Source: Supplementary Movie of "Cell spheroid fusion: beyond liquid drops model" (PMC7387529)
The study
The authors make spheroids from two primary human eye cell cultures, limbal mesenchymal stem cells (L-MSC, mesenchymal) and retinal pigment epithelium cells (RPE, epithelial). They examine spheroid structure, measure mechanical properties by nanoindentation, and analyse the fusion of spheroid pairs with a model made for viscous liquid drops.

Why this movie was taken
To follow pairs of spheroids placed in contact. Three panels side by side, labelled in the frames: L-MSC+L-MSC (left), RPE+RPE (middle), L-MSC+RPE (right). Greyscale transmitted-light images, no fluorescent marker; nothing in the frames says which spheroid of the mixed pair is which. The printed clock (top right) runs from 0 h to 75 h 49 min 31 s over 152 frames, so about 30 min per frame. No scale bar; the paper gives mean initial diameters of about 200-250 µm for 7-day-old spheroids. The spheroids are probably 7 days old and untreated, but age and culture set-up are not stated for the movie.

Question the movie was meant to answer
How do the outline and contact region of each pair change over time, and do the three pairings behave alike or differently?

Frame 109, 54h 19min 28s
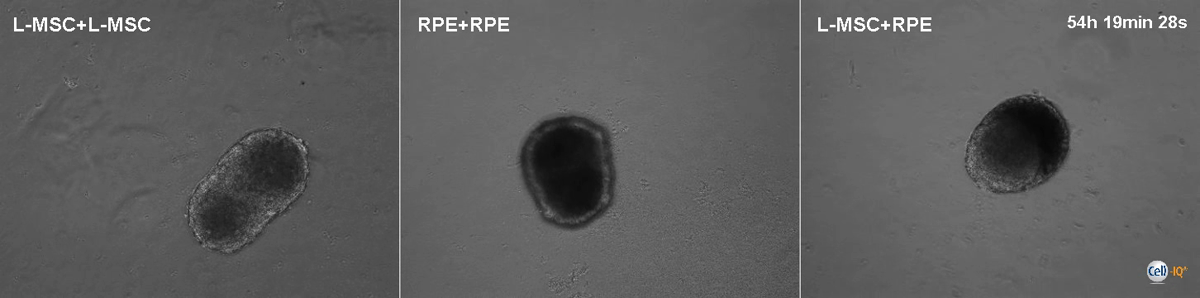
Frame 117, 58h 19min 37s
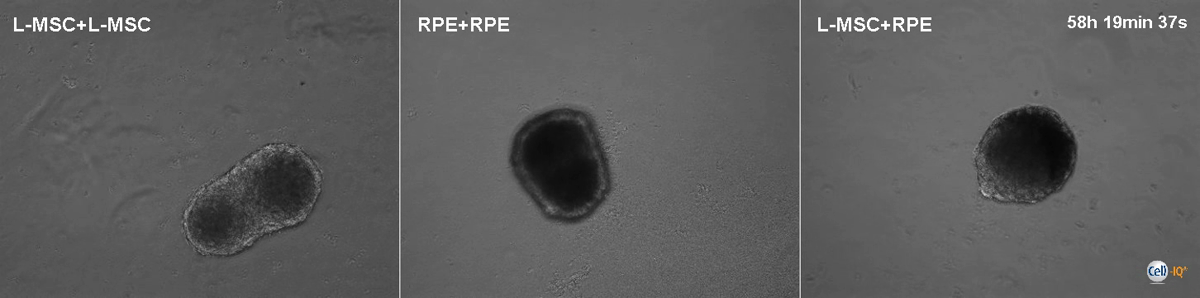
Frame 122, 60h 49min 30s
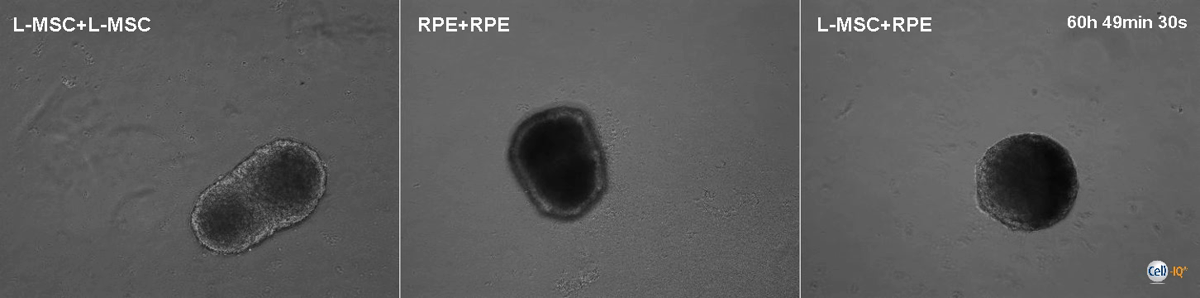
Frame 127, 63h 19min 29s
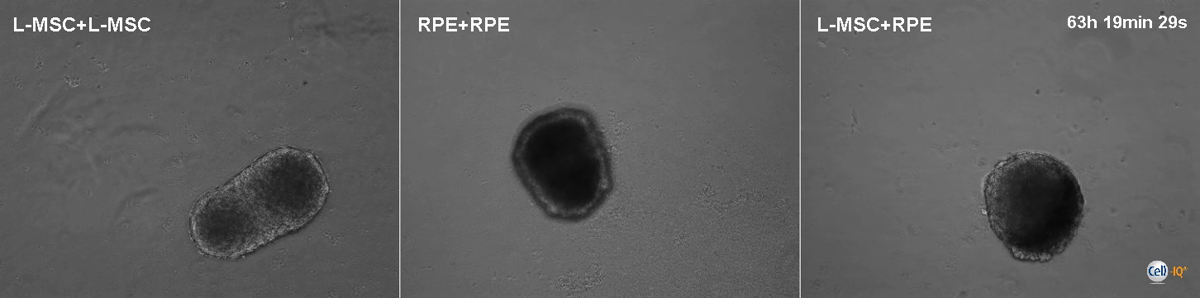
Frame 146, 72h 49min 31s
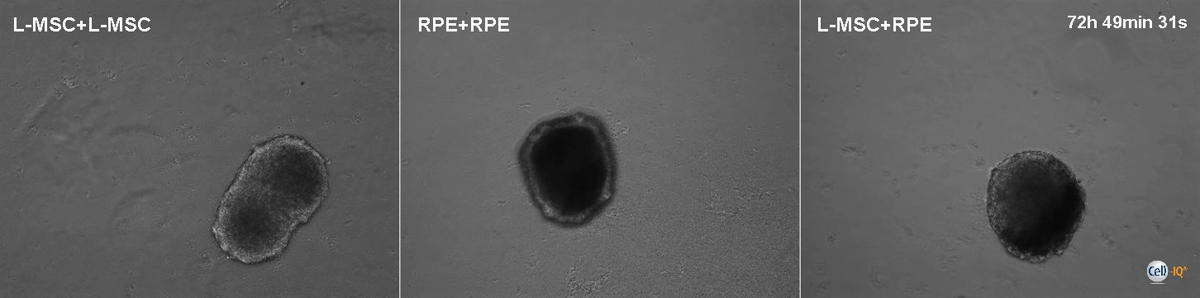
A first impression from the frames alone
The unlike pair reaches the roundest outline of the three while its two tissues stay unmixed. Seen: the mixed pair becomes nearly circular at 58-61 h, while the L-MSC pair keeps a waist and two cores and the RPE pair stays faceted. A dark and a paler territory remain. By eye, its round diameter is about 1.2 times that of one starting spheroid, close to the roughly 1.26 expected for two equal spheres merged at constant volume (geometry). This argues against a mere end-on view of a doublet. Inference: a tension difference between tissues, with one spreading on the other, may drive rounding better than neck curvature between equals. One pair only.

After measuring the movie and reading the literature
Mixed spheroid pair looks roundest after it turns
In one movie with one pair of each type, the pair made of two different eye tissues ends with the roundest outline and keeps a dark and a pale part, but it overtakes the epithelial pair only while its body turns, so the movie cannot show whether it is truly the rounder body in three dimensions.

What could not be tested comes first. There is one pair of each type, no other movie, no depth imaging and no cell label, so neither true 3D roundness nor its cause can be decided.

When two cell balls fuse, the joint outline loses its waist and rounds up. The first reader saw the mixed pair end rounder than either like pair while its tissues stayed apart. As an outline, this is real. The mixed pair reaches a minor-to-major ratio of 0.93 at 60-61 h and settles at 0.90, against 0.85 for the RPE pair and 0.60 for the L-MSC pair. It is above RPE in 42 of 42 frames from frame 111 and above L-MSC in 58 of 58 from frame 95. A dark and a pale territory persist to the end.

The timing makes the ranking doubtful. The RPE pair is rounder in every frame from 4 to 110. The mixed pair overtakes it only as it turns: its dark-to-pale direction swings by more than 100 degrees, the body shifts, the dark part loses optical density and regains it, and roundness slips back afterwards. The late lead over RPE also vanishes at the two strictest cut-offs, and the RPE pair is out of focus.

How much is viewing angle? Tilting an axially symmetric copy of the frame-100 body matches the optical dip but gives only 0.80-0.85, with too little width; a plain end-on view therefore fails. But a rigid body of three unequal axes fits all five outlines tested within about 1 pixel, with no further rounding. It predicts that the two tissue centres should look closer than they do (0.6 v 0.85 of the original separation), which counts against it without excluding it. If it were right, the mixed body would be no rounder than the RPE outline.

The paper reports that mixed pairs fuse nearly as fast as RPE pairs, proposes that RPE migrates over L-MSC, and draws a round final body. Its neck plots stop at 24 h and its mixed pair is oval at 48 h. In heart spheroids an unlike pair already fused faster than both like pairs. What is left is a late outline in one pair.

Seen: the outline, the two territories, the curved dark cap, the turn. Inferred: that dark is RPE and that some true rounding continued. Untested: spreading or tension as the cause. Replicate pairs imaged in 3D past 60 h would settle it.

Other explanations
1. Rigid roll of a three-axis body with no further rounding after about 50 h: about 20%. For: fits all five outlines; the true ratio of shortest to longest axis would then be about 0.79, no rounder than the RPE outline. Against: separation is kept too well (0.85 v about 0.6 needed), though that measure is crude.
2. End-on view of an unrounded, axially symmetric doublet: about 3%. Against: area, width and separation.
3. The mixed body is truly the most spherical of the three because unlike tensions drive rounding: about 10% for the full causal claim. For: curved cap, late AR 0.90 v 0.85. Against: slower than RPE for all frames 41-110, small threshold-dependent late lead, blurred RPE, one pair.
4. Authors' account, low-matrix RPE fuses fast and spreads over L-MSC, while L-MSC is slowed by matrix: compatible with the best reading. It addresses mixed > L-MSC but not mixed > RPE.
5. Settling or flattening in the drop: about 2% alone. For: projected area rises from about 8,800 to 9,900 px over frames 122-152. Not excluded as a contributor.

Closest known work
Nearest: PMC5929561 (opened, passages). Myocyte-fibroblast spheroid pairs reached a wider junction angle at 19 h (168°) than fibroblast pairs (140°) or myocyte pairs (107°), changing 1.4 and 3.6 times faster. Same: an unlike pair beats both like pairs. Differs: replicated, early angle rather than final outline, and the tissues intermix. What is left as new: only a late outline ranking with territories kept, in one pair.
PMC7387529 (source, opened): mixed nearly as fast as RPE; RPE spreading over L-MSC proposed; round final body drawn.
PMC11892564 (opened, passages): review citing the source for epithelial cells overgrowing mesenchymal ones.
PMC10403547 (opened, passages): higher-tension cells go inside, lower-tension cells outside; starts from mixed cells.
PMC9461702 and PMC13141807 (search openings only): automated spheroid-fusion morphology; maturity of unlike spheroids governing fusion and concentric layout.

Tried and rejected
- First segmentation overshot and failed on RPE frame 152; replaced, with RPE also measured on its dark core.
- My own first reading, that simple tilt explains most of the late rise, was tested and failed: it gives AR 0.80-0.85 at the tilts that match the optical density.
- My reading that the growth in width proves true rounding also failed: a rigid three-axis body gives the same widths.
- Limits of the tilt model: untilted it gives separation 32 px and offset 5.6 px, against 40 and 10 seen, because it forces symmetry on a lopsided cap; only relative changes were used.
- Diameter ratio as proof of a sphere: too weak, since pre-turn width is already 1.16 times one start spheroid.
- Single-threshold ranking: the late lead vanishes at strict cut-offs.
- L-MSC pair as a tilt example: cores 50 px apart at frame 48, 84 px at 119; tilt is the simplest reading but true re-elongation is not excluded.
- Total optical density rises in both RPE-containing panels, so it was not used as conserved.
- Fig. 4 axis ratios judged by eye; the figure file was not available for measurement.

